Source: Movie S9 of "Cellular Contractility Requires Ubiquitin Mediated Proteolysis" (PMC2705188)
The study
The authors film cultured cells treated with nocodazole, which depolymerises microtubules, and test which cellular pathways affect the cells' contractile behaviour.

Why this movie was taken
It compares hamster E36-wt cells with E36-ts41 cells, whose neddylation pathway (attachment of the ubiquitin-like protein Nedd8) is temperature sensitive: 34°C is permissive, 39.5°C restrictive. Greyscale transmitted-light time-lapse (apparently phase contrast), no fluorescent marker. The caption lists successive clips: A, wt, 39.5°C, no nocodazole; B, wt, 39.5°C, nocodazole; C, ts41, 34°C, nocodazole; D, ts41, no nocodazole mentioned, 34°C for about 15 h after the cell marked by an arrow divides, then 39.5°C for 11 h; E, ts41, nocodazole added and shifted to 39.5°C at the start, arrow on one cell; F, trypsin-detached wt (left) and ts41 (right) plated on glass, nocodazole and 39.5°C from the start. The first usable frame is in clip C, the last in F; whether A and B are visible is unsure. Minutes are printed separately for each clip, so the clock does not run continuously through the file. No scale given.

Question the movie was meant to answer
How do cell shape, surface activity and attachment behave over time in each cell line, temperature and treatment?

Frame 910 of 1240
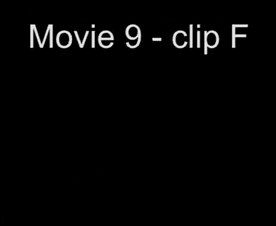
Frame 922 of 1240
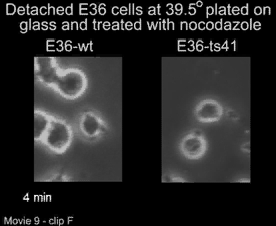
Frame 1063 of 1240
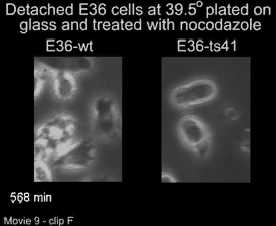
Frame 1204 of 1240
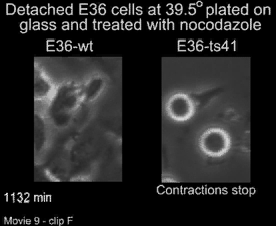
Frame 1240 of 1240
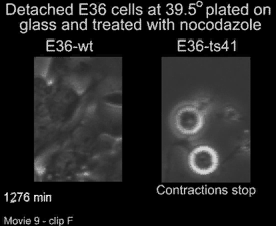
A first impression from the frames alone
Thin, dark, partly branched processes appear around ts41 cells as they stop lobing. Seen: at 892 min, and most clearly at 1024 min, the ts41 field contains long, thin, dark, branching strands running past the two haloed cells. At 1132 to 1144 min tapering dark strips remain, one joined to or touching the upper sphere. The early ts41 frames shown lack them. The notes treated only one strip, as a tether. Known: cells with low RhoA or myosin activity often become arborised, with thin branched tails left when the body retracts. Inference: the strands could be processes of cells whose RhoA output has collapsed, which would suggest the smooth sphere is a low-tension rather than an evenly tense state. They could instead belong to another flat cell crossing the field, or be retraction fibres, because their cell of origin cannot be traced.

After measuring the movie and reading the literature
Thin shifting strands around rounding cells
In one field with two central neddylation-defective hamster cells, thin dark strands appear on the glass as the cells stop squeezing and round up; most of the large pieces run to the edge of the picture, so they cannot show whether the round cells are slack or tense.

What is missing comes first: no membrane marker assigns the strands to cells, and no tension or RhoA measurement exists for these two spheres. The evidence is one field with two central cells.

Trypsin-detached ts41 cells were plated in nocodazole at the restrictive temperature. They lobe for hours and then become bright smooth spheres. Thin dark strands do appear. They are absent in 63 of 63 frames up to 752 min, present in 6 of 11 at 756-880 min and in 32 of 33 afterwards, peaking at 1012 min. Synthetic lines are mostly recovered in early frames, though they were probably deeper than the faintest strands, and the filter misses some visible strand. The pattern remodels over tens of minutes. It begins before lobing has ended, which adjusts the first reader's timing. Fig 7 appears to print the same field with strands at 13, 17 and 21 h, without comment in the passages read.

Whose are they? At peak the largest piece reaches the left or bottom edge in 12 of 14 frames, against 4.7 expected by random placement. That favours a neighbour for the main branch. The neighbour's halo is an imperfect match: it is often there early without strands, and in only 4 of 19 late frames while strands persist. A strip was left beside the lower cell as it rounded, one event. A strip near the upper sphere, detected in 9 of 19 late frames, stays nearly still while the sphere moves: 3.8 against 18.5 pixels per step over six steps, with no positive correlation. That fits a foothold on the glass, a left-behind fibre or an unrelated piece, and goes against a process carried by the sphere.

Are the spheres slack? The paper's own blot and active-RhoA rescue suggest low contractility. Tails after Rho or ROCK inhibition are known, including in nocodazole-treated T cells. But the strands do not test it. Wild-type cells in the clip also make dark processes, a ts20 cell draws branched arms in on rounding, retraction fibres form in ordinary contractile rounding, and quiet cells in three informative other movies (S7A, S8D, S10) show no lasting network. One neddylation study reports more active Rho, not less.

So the observation stands for this field, the mechanism cannot be told, and the new part is small: "failed to re-adhere" might hide thin footholds.

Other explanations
1. Arborised tails of the two central cells from RhoA or myosin collapse, about 20%. For: timing; lower pMLC; long tails after Rho or ROCK inhibition. Against: border contact of the largest piece, 12 of 14 frames; strip does not travel with the upper sphere; 0 of 3 informative other movies have a lasting network; wild-type cells in the same clip show ragged dark processes as they flatten. Needed test (RhoA or ROCK block in wild type at this stage, filmed in phase contrast) is not available: S6 is fluorescence only.
2. Retraction fibres or remnants left on rounding, about 20%. For: strip beside the lower cell at 844-868 min; stationary upper strip; arms left and drawn in by the S8D cell. Against: as sole cause, the total grows to 1012 min and remodels.
3. Debris, focus or compression, about 5%. For: the late strip is stationary. Against: steady background (54-55), early zero with good synthetic recall, remodelling, and strands in printed Fig 7.

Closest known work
Nearest: PMC2808253 (opened), T cells in nocodazole; adding the ROCK inhibitor Y-27632 often draws the uropod into a long tail attached to the substrate. Same: no microtubules, low ROCK output, attached tails. Differs: crawling T cells on ICAM-1, minutes, drug.
PMC4848558 (opened): TAT-C3 gives monocytes very long trailing ends and it cites branched RhoA/RhoB-null macrophages. Differs: crawling leukocytes, no nocodazole.
PMC10165398 (opened): HeLa cells leave retraction fibres on rounding in mitosis or after Accutase, driven by intact actomyosin.
PMC8966269 (opened): neddylation inhibitor MLN4924 raises active Rho and gives PC3 cells multiple short protrusions, opposite in direction on Rho.
PMC9106588, PMC4910015: abstract openings only.
Left as new: only a description of strands in one nocodazole-treated ts41 field, already visible in Fig 7; no new mechanism.

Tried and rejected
My first draft said the strip stays beside the upper sphere as if attached; the displacement test came out against it travelling with the sphere, so the claim was dropped. A panel-median dark mask flagged plain background, up to about 2,000 px, and was replaced by the top-hat. Sphere-to-strand distance and gap-to-halo are not evidence of attachment, because the halo mask sets their floor. The wild-type count (23 to 530 px medians) is not a clean control: only 29-48% of that panel is halo-free and whole flat cells pass; it does not show strands to be specific to ts41. The third-halo count may include some halo of the lower central cell in the last frames. Two searches returned mostly neuronal dendrites.

